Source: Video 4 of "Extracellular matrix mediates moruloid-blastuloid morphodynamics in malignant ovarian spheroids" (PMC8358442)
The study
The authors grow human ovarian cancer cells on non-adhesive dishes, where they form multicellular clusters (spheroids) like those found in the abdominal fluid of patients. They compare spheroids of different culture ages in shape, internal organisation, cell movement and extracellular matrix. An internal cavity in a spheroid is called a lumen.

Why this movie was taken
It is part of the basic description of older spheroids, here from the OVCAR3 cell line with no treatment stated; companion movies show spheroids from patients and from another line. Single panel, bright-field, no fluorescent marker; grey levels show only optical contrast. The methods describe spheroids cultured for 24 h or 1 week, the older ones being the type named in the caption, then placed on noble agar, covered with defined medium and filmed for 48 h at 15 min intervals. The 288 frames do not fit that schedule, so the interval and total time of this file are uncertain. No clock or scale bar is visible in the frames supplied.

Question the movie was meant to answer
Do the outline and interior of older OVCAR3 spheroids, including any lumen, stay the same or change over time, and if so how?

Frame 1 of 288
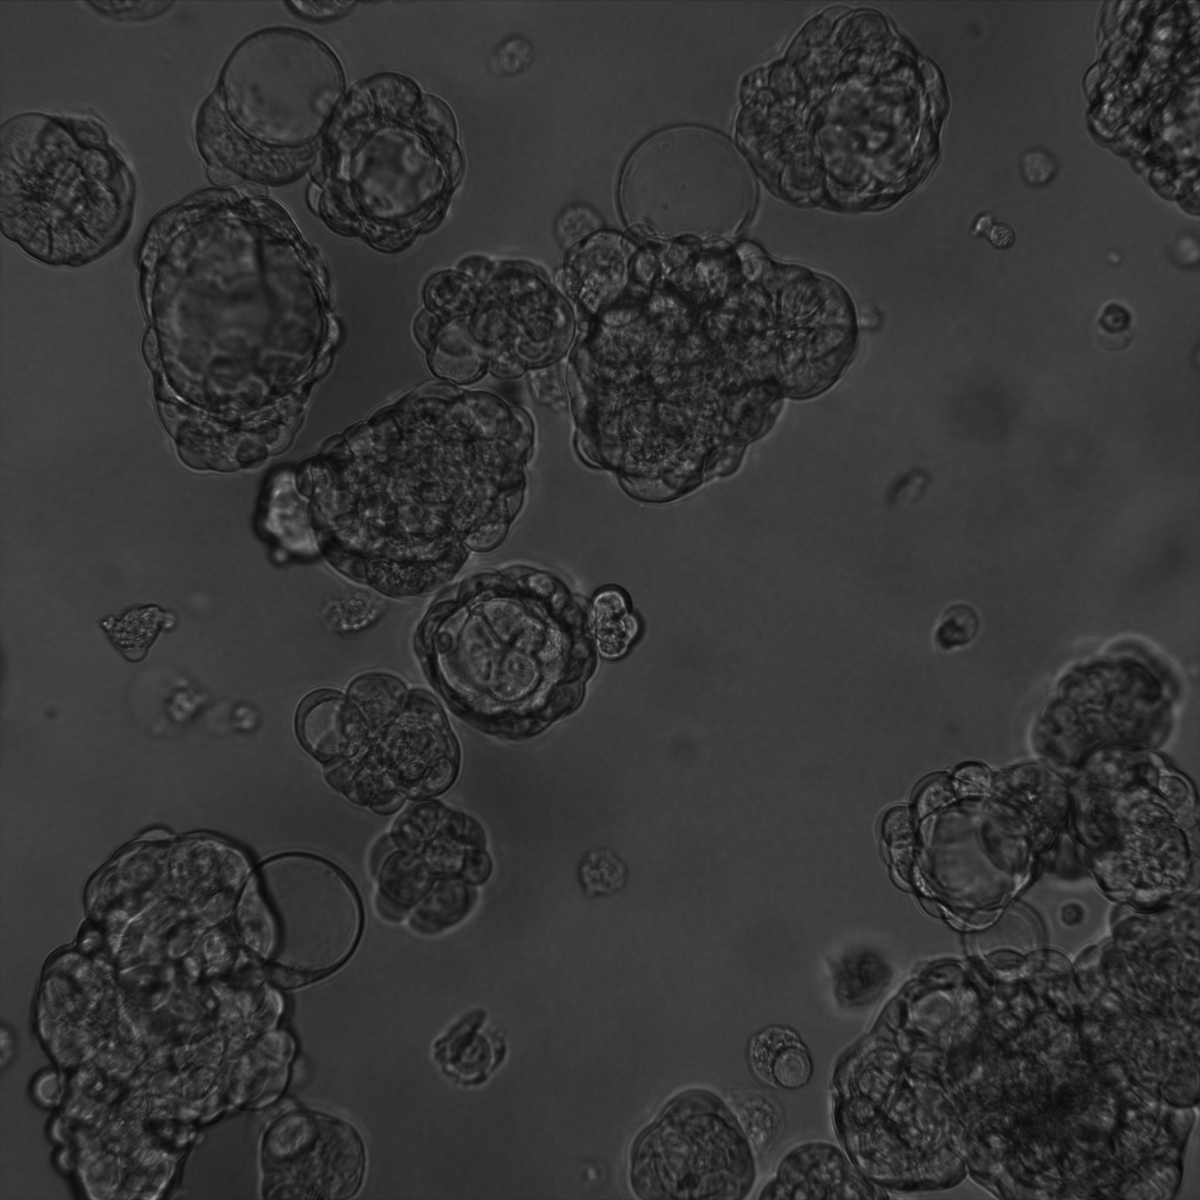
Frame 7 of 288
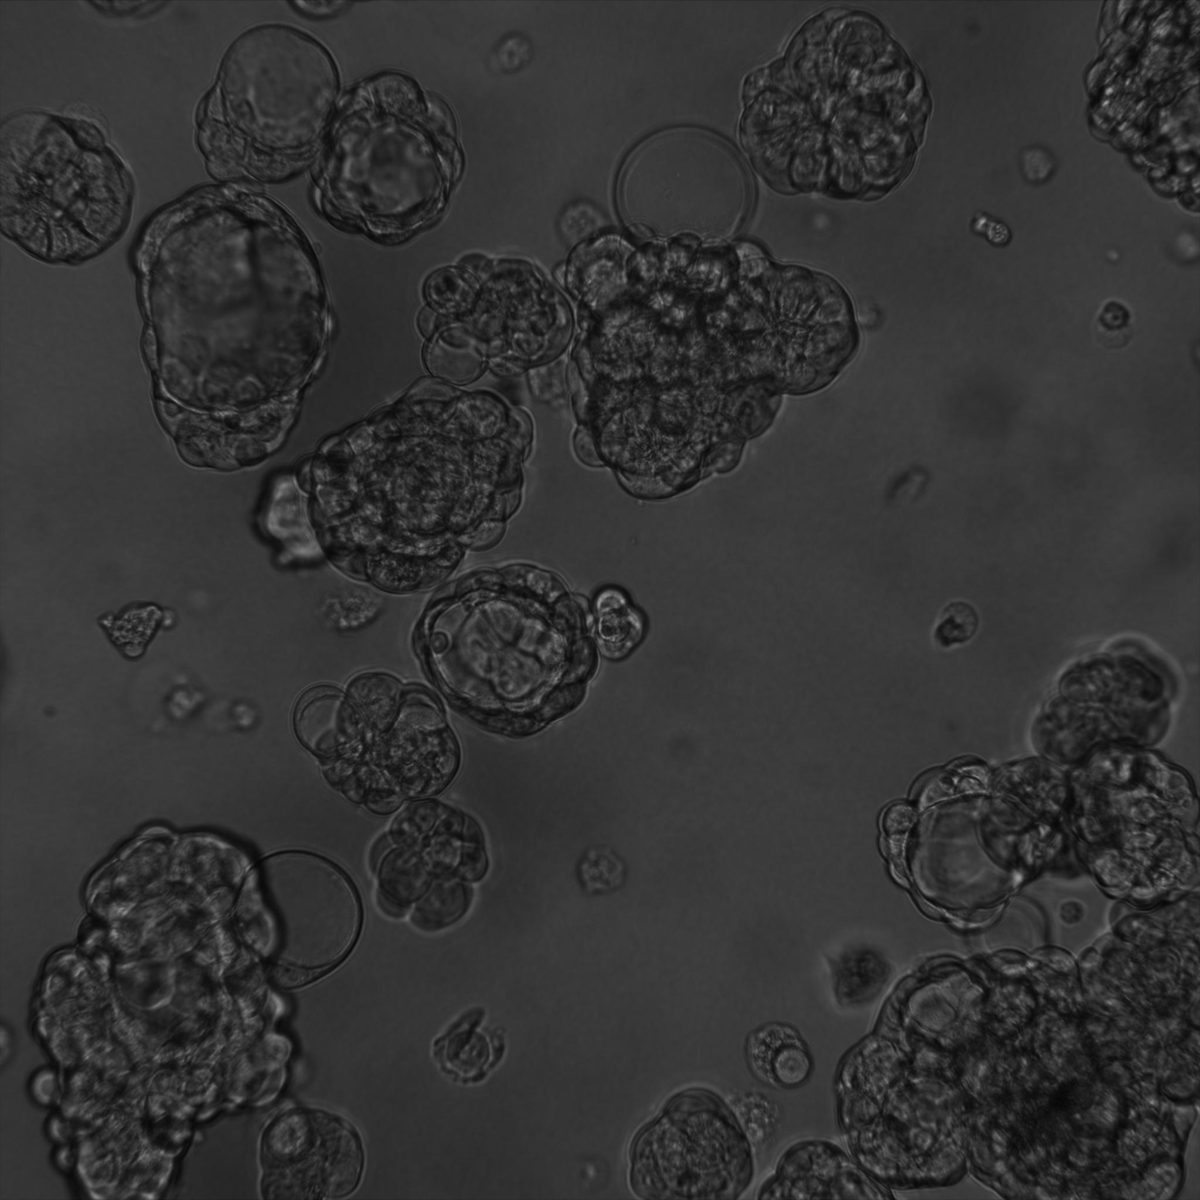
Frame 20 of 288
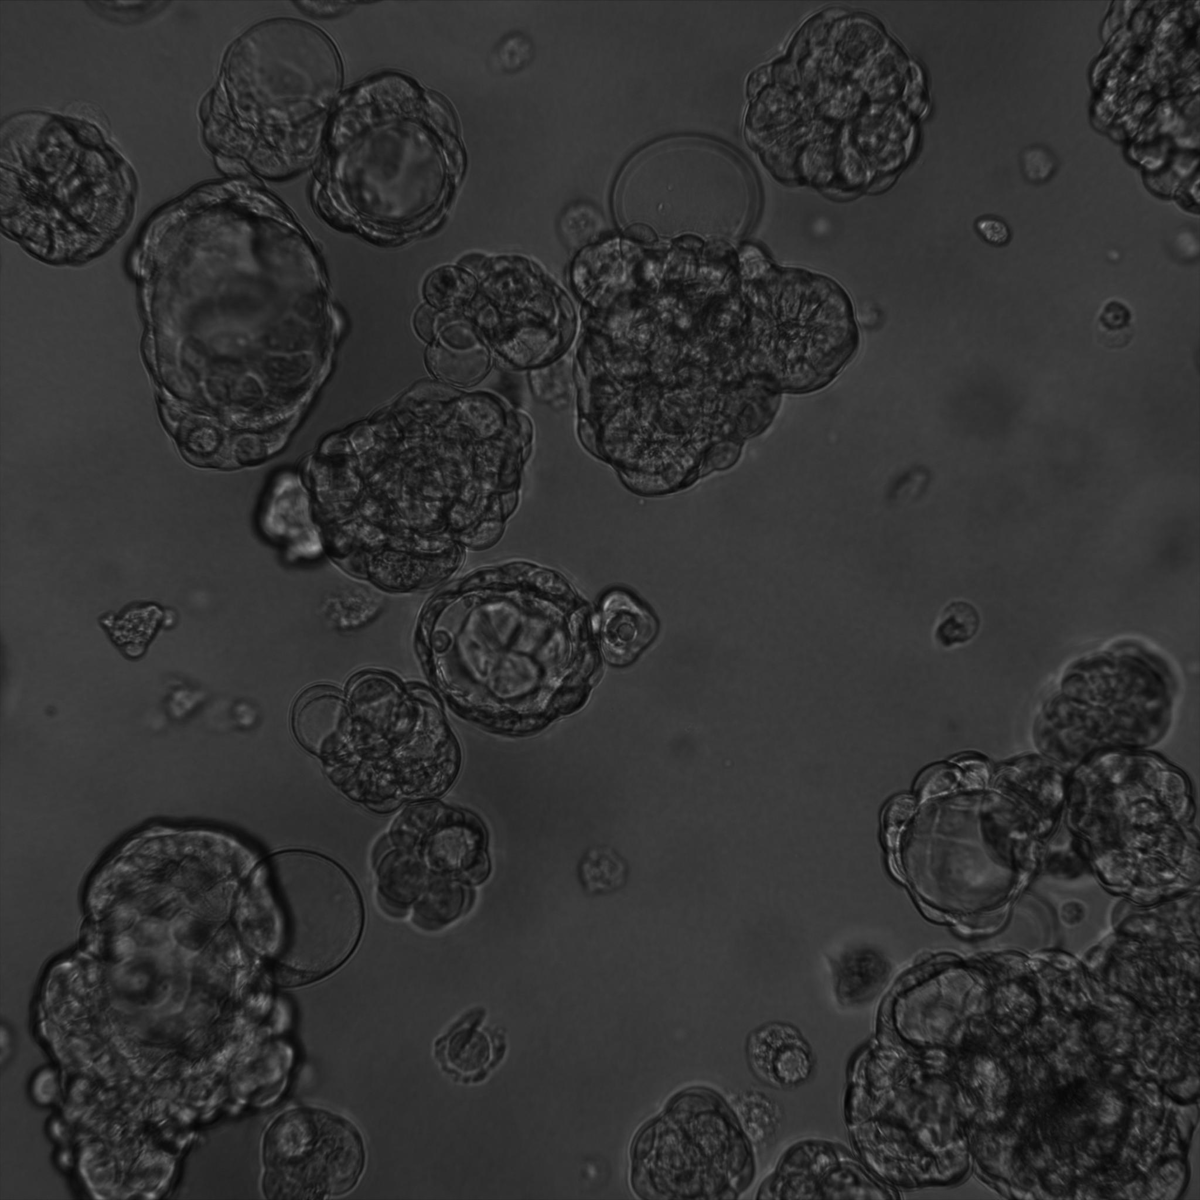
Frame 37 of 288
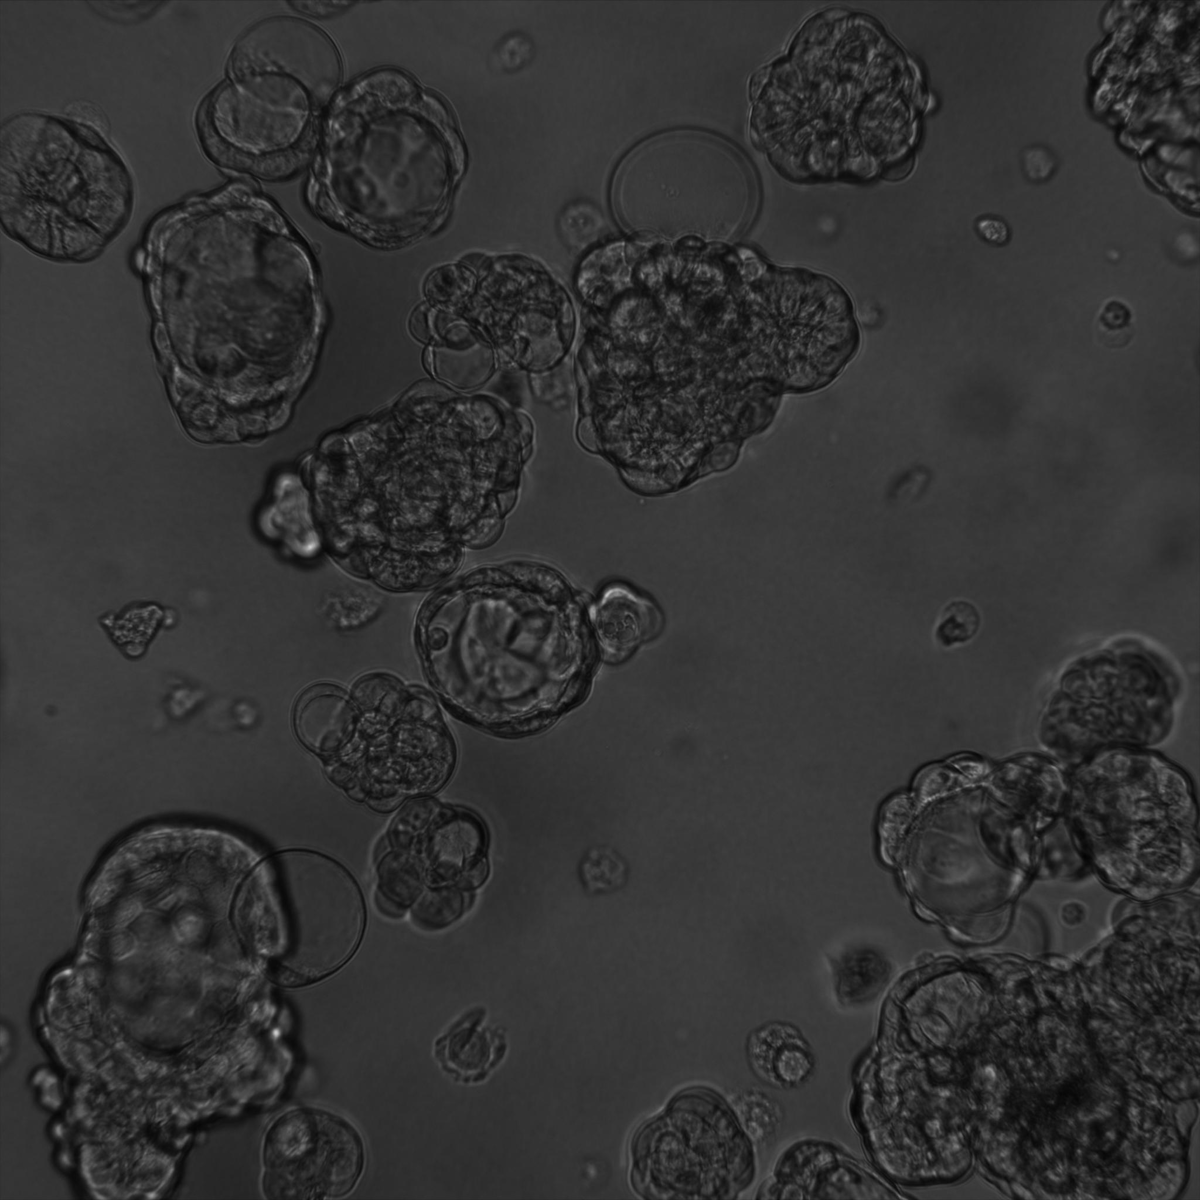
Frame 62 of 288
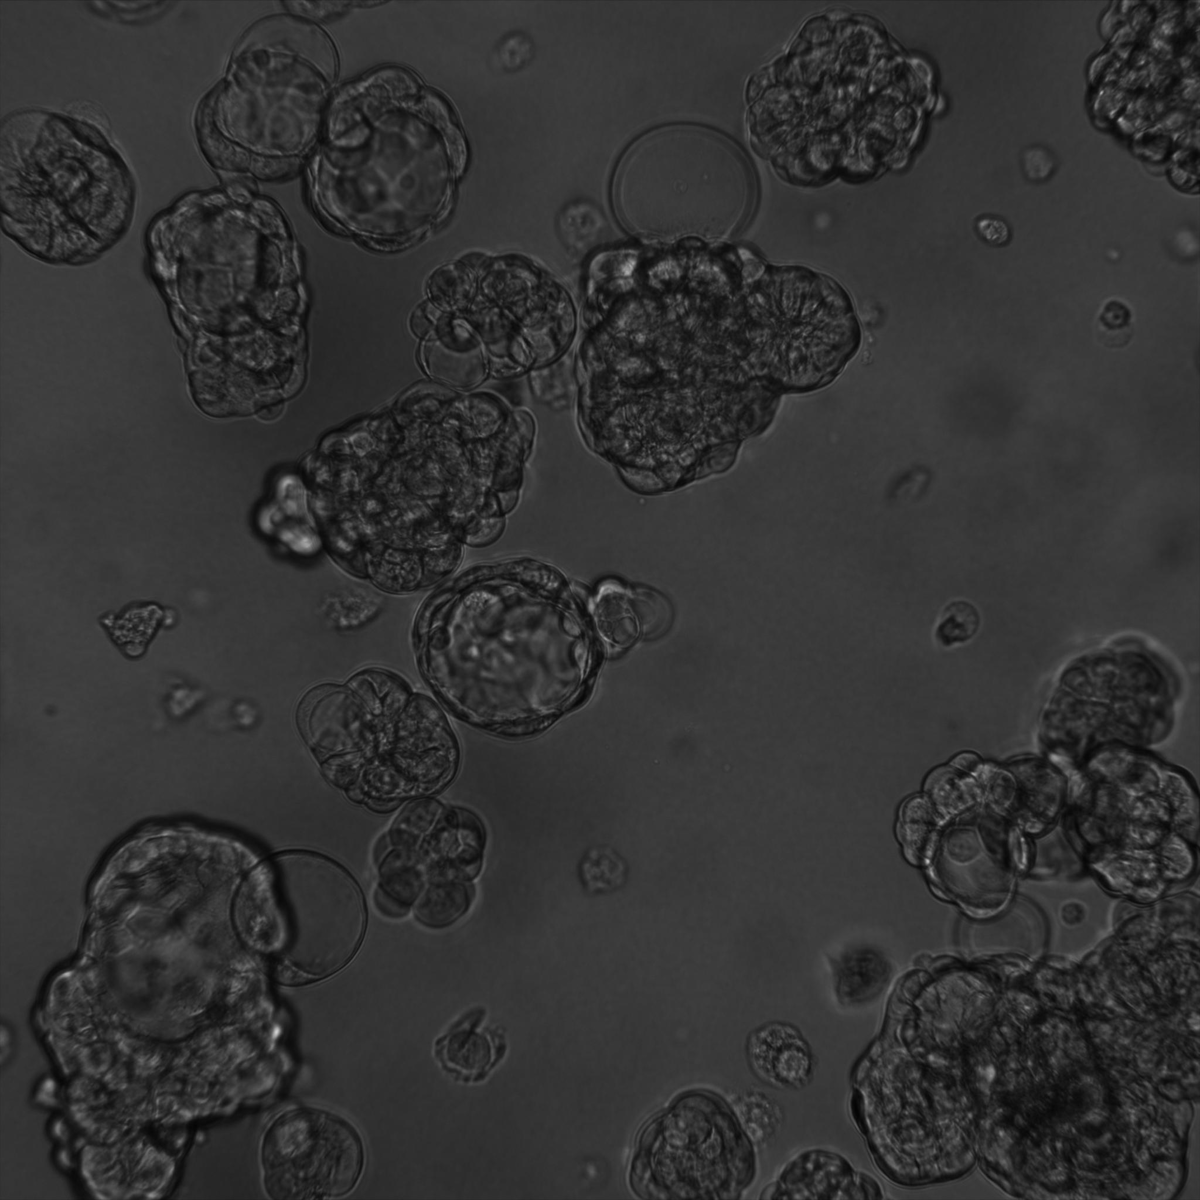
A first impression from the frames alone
A thin-walled transparent sphere appears to form during the movie from a small refractile cell or cell pair. Seen: the body begins as a compact, bright, two-lobed structure. By about frames 17-50 it is wider, with a ring inside. From about 58-66 a very thin, transparent outline extends beyond it, and by 89-107 a large clear sphere sits beside a small bright cap. The sphere then persists to frame 288 and survives the collapse of the central spheroid. My notes treated thin-walled spheres as existing structures and missed this apparent birth. Inference: these spheres may be giant blebs or hydropic vacuoles of single swelling cells, possibly dying ones, and not small epithelial lumens. Ordinary blebs usually retract within minutes, so one lasting this many samples would suggest lost cortical attachment or oncotic swelling. A sphere rolling into view is the main alternative.

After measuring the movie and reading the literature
Clear spheres grow from a small cell cluster
In one film, one small cell group stuck to a hollow ovarian cancer spheroid slowly swells into a large clear sphere that lasts to the end, and a smaller one forms beside it; the film cannot show whether these are swollen dying cells or tiny fluid-filled cysts.

What the spheres are could not be tested: there is no nuclear, membrane or death marker and no z-stack. What follows is one cluster in one film.

The first reader saw a clear sphere appear beside a small bright body on the flank of a hollow OVCAR3 spheroid. At full resolution this is correct. At frame 1 the body has a bright cap, a granular middle and an in-focus right lobe. The lobe widens and pales, separates as a thin outline by about frames 41-47, is a clear sphere by 76-110 and remains to 288.

The right edge moves from x = 641 to 676 px by frames 76-85, in steps of at most 3 px. Fitted radius is flat near 24 px until about frame 46, then rises to 34.7 (96-105) and 46.0 px (275-288). An in-focus lobe changing continuously argues strongly against a ready-made sphere rolling into view. Frame order is intact and drift small. When the host collapses, the sphere shifts 17 px in one step and survives; the radius dip there (40.5 to 37.7) coincides with a change in fitted arc. No constant-size control worked.

The same body makes a second sphere, from a ring inside a cell to a double-walled sphere of about 20 px radius; a third arc was not traced.

Two readings are about equally likely. Ballooning of a cell (45%) is favoured by the fall in rim contrast over frames 1-50, by no visible nucleus or lining, and by one V3 sphere collapsing to a ghost. But contrast does not fall further while the radius nearly doubles, and two of three V3 spheres inspected persist. A stretched cell around a vacuole or micro-lumen (45%) is favoured by the second sphere's origin as an inner ring and by another thin sphere in this field, which later reveals cytoplasm and a nucleus-like disc in its wall. Lost cortex and cell death are inferences.

No birth was found in sampled frames of 4 of 4 other movies opened. The paper's passages read describe lumen fluctuation only; Fig 2H shows a clear ring beside an OVCAR3 spheroid by 12 h, without comment. Figs 4 and S16 were not opened. Cell swelling in necrosis is known (PMC10657445). What is left as new is modest: a well-resolved origin of long-lived clear spheres in one cluster, cause unknown.

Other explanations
1. Cell-lined vacuole or micro-lumen (signet-ring-like cell or tiny cyst), about 45%, practically equal. For: the second sphere starts as a ring inside a cell; the one lower-left sphere examined closely looks empty apart from a basal wedge at frames 1-90, then reveals granular cytoplasm in its wall as the inner space shrinks (105-165), with a nucleus-like disc at 200, so thinness in bright-field does not exclude a lining; in V3 one of the persisting spheres gains an inner compartment and dark wall by frames 72-97; a neighbouring small spheroid opens a cavity. Against: no inner boundary was followed from small size in the large sphere, and no lining is seen there.
2. Pre-existing sphere rolling or focusing into view, under 5%. Against: in-focus lobe from frame 1, edge steps of at most 3 px. No z-stack exists.
3. Ordinary short-lived bleb, under 5%. Against: outlasts 200 frames; frame interval uncertain (15 min in Methods is not confirmed for this file).
4. Gas bubble or droplet, about 2%. Against: arises from a cell lobe; faint contrast.
5. Optical or file artefact, under 2%.

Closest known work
Nearest opened: PMC8358442, the source: same movie and same theme of lumen volume change; left as new is only that in one small cluster clear spheres arise during filming and one lasts to the end.
Nearest opened on mechanism: PMC10657445 (passages): cell swelling (oncosis) late in regulated necrosis triggers NINJ1 oligomerization in MEFs. Same: swelling of cells. Different: induced death, other cell type, ends in permeabilization; here no death marker and no lysis.
Not opened, listing only: PMC5752838 (review, membrane changes in programmed death); PMC13547361 (vacuolar apical compartments in lumen initiation).
Five literature searches found no report of such births on ovarian spheroids; a weak negative.

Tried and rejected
First circle tracker locked on to wrong radii, replaced by an outermost dark-rim fit. Second-ring fits unreliable before about frame 200. Older spheres as constant-size controls failed. Interior texture contaminated by overlapping cells and fringes, not used. Dilution test by rim contrast: fits frames 1-50 only, not the later growth. Candidate births in V5 and V6: the V5 object is a hollow cyst with internal structure and the V6 flank pair has internal vacuoles from frame 1 without a large clear sphere. V7's last frame nearly equals its first (difference 0.9 against 11.7 to the frame before it), a loop in that file, not relevant here. No micrometre size: no scale for this file.

